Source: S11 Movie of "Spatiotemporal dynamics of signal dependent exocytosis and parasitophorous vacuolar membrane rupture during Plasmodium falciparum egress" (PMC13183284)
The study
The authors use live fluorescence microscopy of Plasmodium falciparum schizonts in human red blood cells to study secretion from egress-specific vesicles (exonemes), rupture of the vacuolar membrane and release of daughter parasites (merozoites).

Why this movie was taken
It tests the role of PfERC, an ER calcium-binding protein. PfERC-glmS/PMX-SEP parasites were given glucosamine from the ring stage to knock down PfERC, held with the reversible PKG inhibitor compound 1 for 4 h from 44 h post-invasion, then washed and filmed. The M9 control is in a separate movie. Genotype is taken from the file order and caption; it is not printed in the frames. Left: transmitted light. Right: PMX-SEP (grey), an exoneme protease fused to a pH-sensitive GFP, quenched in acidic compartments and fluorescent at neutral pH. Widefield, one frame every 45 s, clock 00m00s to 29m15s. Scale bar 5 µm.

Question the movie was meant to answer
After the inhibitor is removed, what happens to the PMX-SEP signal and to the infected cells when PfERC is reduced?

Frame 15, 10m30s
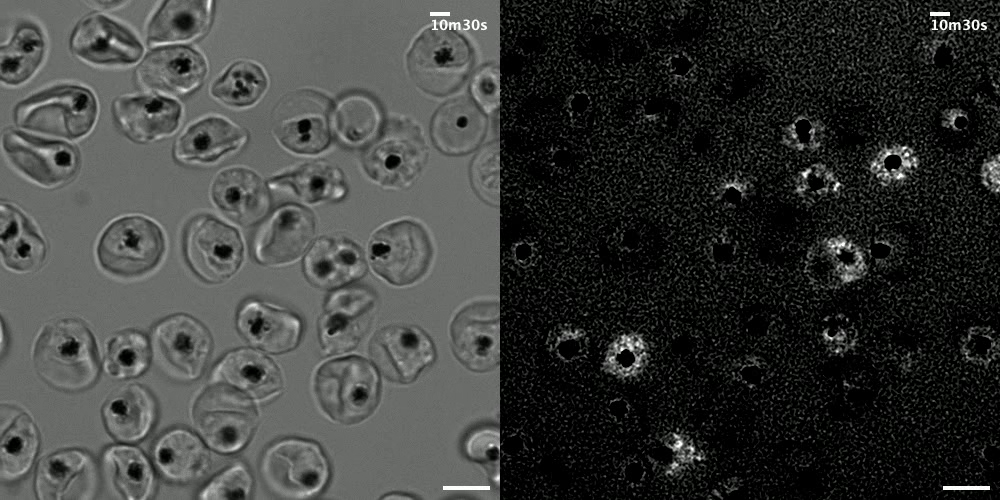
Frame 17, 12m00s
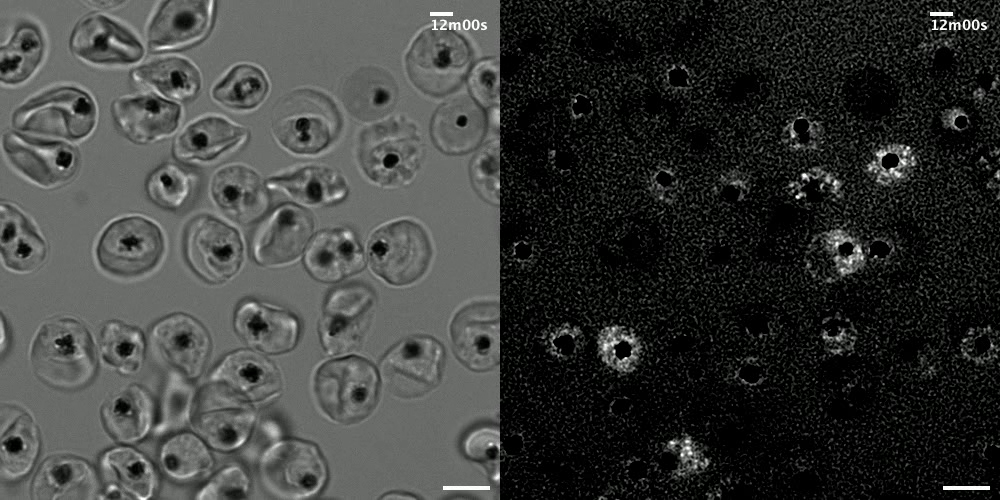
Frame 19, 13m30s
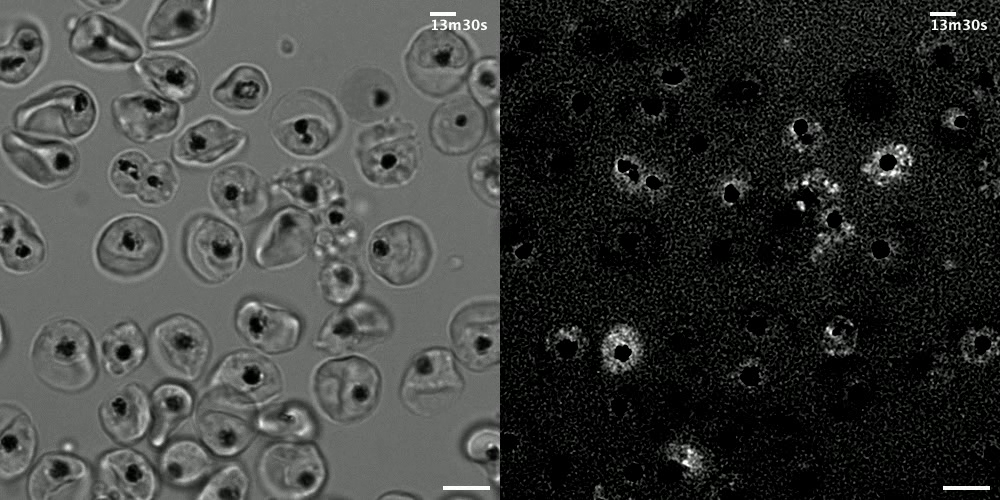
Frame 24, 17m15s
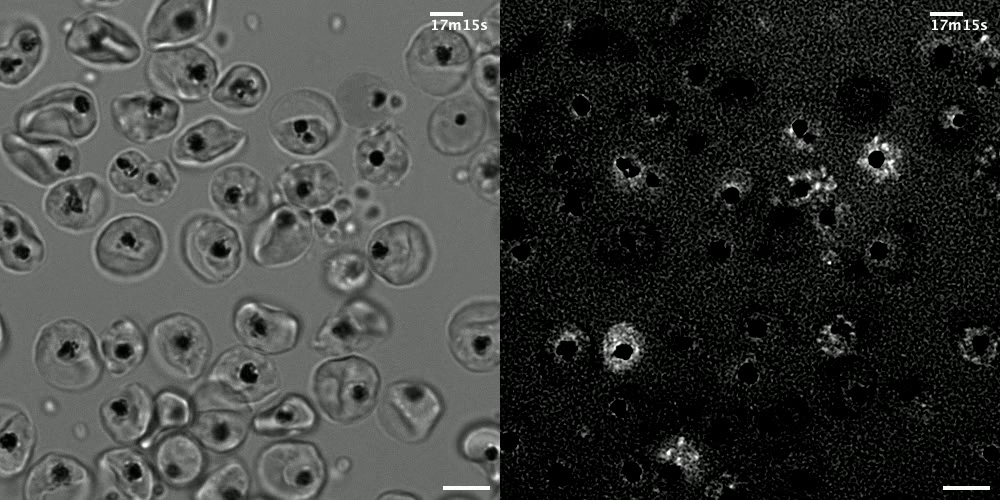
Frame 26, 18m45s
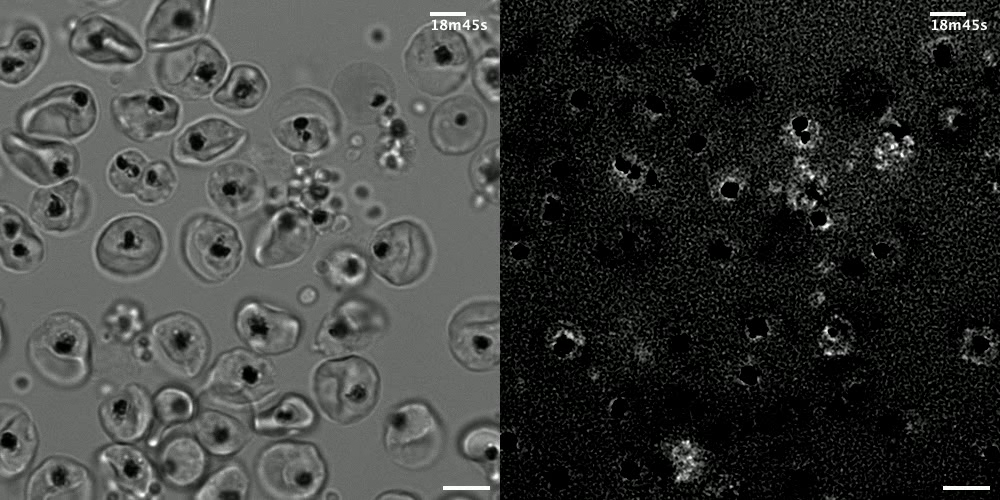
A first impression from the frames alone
Two neighbouring schizonts appear to lose vacuole and host integrity in opposite orders. Seen: in the brightest schizont the host outline turns scalloped and its pale cytoplasm shrinks over several minutes, while PMX-SEP stays clustered around the haemozoin until merozoites appear at 18m45s. At the field edge, PMX-SEP drops between 11m15s and 12m00s, but the host outline holds until about 20m15s. Known: the vacuole normally opens first, and host shrinkage with vacuole swelling has been reported before egress. Inference: if retained reporter means a closed vacuole, the host is compromised before the vacuole opens in one cell and long after it in the other. Weak or unbalanced protease activation under PfERC knockdown could uncouple the two steps. Against this, retained PMX-SEP could be bound to membranes and so hide vacuolar rupture, and the edge cell is only partly in view.

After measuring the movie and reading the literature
Red cell falls apart before parasites emerge
In one of four closely examined infected cells the red cell membrane broke into blebs about nine minutes before the parasites came out of a body that still looked enclosed, while a neighbour probably followed the usual vacuole-first order; similar blebbing in one control cell, which did not release parasites, gives no reason to blame loss of PfERC.

The deciding test, a vacuolar marker and a host membrane marker in these PfERC cells, cannot be run on these movies. What follows about vacuole closure is inference.

Malaria parasites leave the red cell through two membranes, the vacuole and then the host membrane. The first reader saw two neighbouring schizonts that seemed to open these in opposite orders.

Of four releasing schizonts viewed closely, one looked host-first, one vacuole-first, and two could not be ordered at 45 s. In the brightest schizont the host is smooth to frame 12, scalloped by frame 15, and reduced to scraps around a round, sharply bounded body by frames 22-24; merozoites appear at frame 26. PMX-SEP stays flat until then. In the edge cell, separate bodies replace the compact parasite mass at frame 17, while the host outline lasts to frame 27. SEP falls from 18.3 to 5.6 at that step, but later values (up to 11.0) overlap those at frames 7-9, and the cell is cropped. That part of the observation is only partly secure.

The edge cell is most likely ordinary: its 495 s gap is near the paper's mean of 446 s, and one S10 control cell shows the same order.

For the brightest cell, retained SEP is weak evidence. In S3, SEP persists for minutes after the EXP2 ring begins to open, and in one row it rises as EXP2 falls. The better evidence is the sharp round body without separated merozoites. I put a closed vacuole at about 60%.

An M9 control schizont in S10 also has a smooth host that becomes scalloped at frames 15-17 and leaves a bare round body. This gives no support for a PfERC effect. It is not a full match: that cell released nothing by frame 28, and its SEP looked weaker from about frame 17, so it may be dying. One cell per genotype cannot support any comparison of rates. The cause of blebbing is untested.

The paper reports the vacuole-first order; I found no mention of host-first cells in the parts read, including Fig 7 and Fig 3. S7 Fig and the second reviewer response were not opened. The nearest known result is red cell ghosts that extruded parasites still inside an EXP2-labelled vacuole (PMC5612957). Host changes minutes before egress (PMC3564835) and premature host rupture without SERA5 (PMC5500368) are also known. What remains is one cell with slow blebbing and then release: a new case of a known kind.

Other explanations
1. PfERC loss uncouples the ruptures: about 7%. For: knockdown movie. Against: host blebbing also in 1 M9 control cell; edge delay near the normal mean. Not testable as a rate: 1 cell in each genotype, one movie each.
2. In the brightest cell the vacuole had already opened and SEP stayed bound or trapped: about 30%. For: in S3, SEP rose to its peak while the EXP2 area fell in row 1; it stayed about 0.54-0.75 of peak for minutes after the EXP2 drop in row 2; in row 3 it was 0.57 after opening against a usual level of about 0.65 before. Against: sharp edge and no separated merozoites before frame 26.
3. Edge cell fall is focus, rotation or cropping: about 20%. For: haemozoin leaves view and SEP peaks at frame 15; later SEP overlaps earlier values. Against: simultaneous lasting change to separate bodies under a steady outline.
4. Published pre-egress host shrinkage with vacuole swelling: about 10% as the whole explanation. For: lasts minutes. Against: here the membrane fragments into blebs.
5. Light damage or death: not excluded, about 20% as a contributing cause. For: the control bleb cell never releases. Against: the brightest cell does release.

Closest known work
Nearest: PMC5612957 (passages read). Same: red cell ghosts that had extruded parasites still inside an EXP2-positive vacuolar membrane, so host opening before vacuole opening is known. Differs: a study of heparin-treated cells, with a vacuolar marker. Left as new: only the slow blebbing over about nine minutes followed by release, in 1 cell, with vacuole closure unproven.
PMC3564835 (passages read): vacuole swelling, host shrinkage and poration over the last 6.8 min; no blebbing away of the host described in the passages read.
PMC5500368 (passages read): SERA5 loss causes premature host rupture; host poration coincides with vacuole rupture in the E64-treated cells; membrane vesiculation follows egress. Here blebbing comes minutes before release.
PMC13183284 (source, passages read): vacuole-first order with variable delay.
PMC4233320 (title and opening only): spontaneous red cell membrane vesiculation, relevant to egress.

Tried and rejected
Fluorescence shadow of red cells as a measure of host content: brightest host 0.73-0.97 and edge host 0.83-1.00 of medium at frame 10, against 0.22-0.63 in six other cells; but two other cells gave 0.86-0.95, hand-picked medium points ranged 0.65-1.12 (0.57-1.08 at frame 14), and SEP halo can fill the shadow. Not used as evidence.
Texture fraction of the upper host half failed to separate stages.
SEP retention as a test of vacuole closure: rejected, because SEP persists after EXP2 falls in S3.
Edge-cell SEP alone as proof of opening: rejected, because levels after the fall overlap those at frames 7-9.
Search for host blebbing before release found nothing closer.

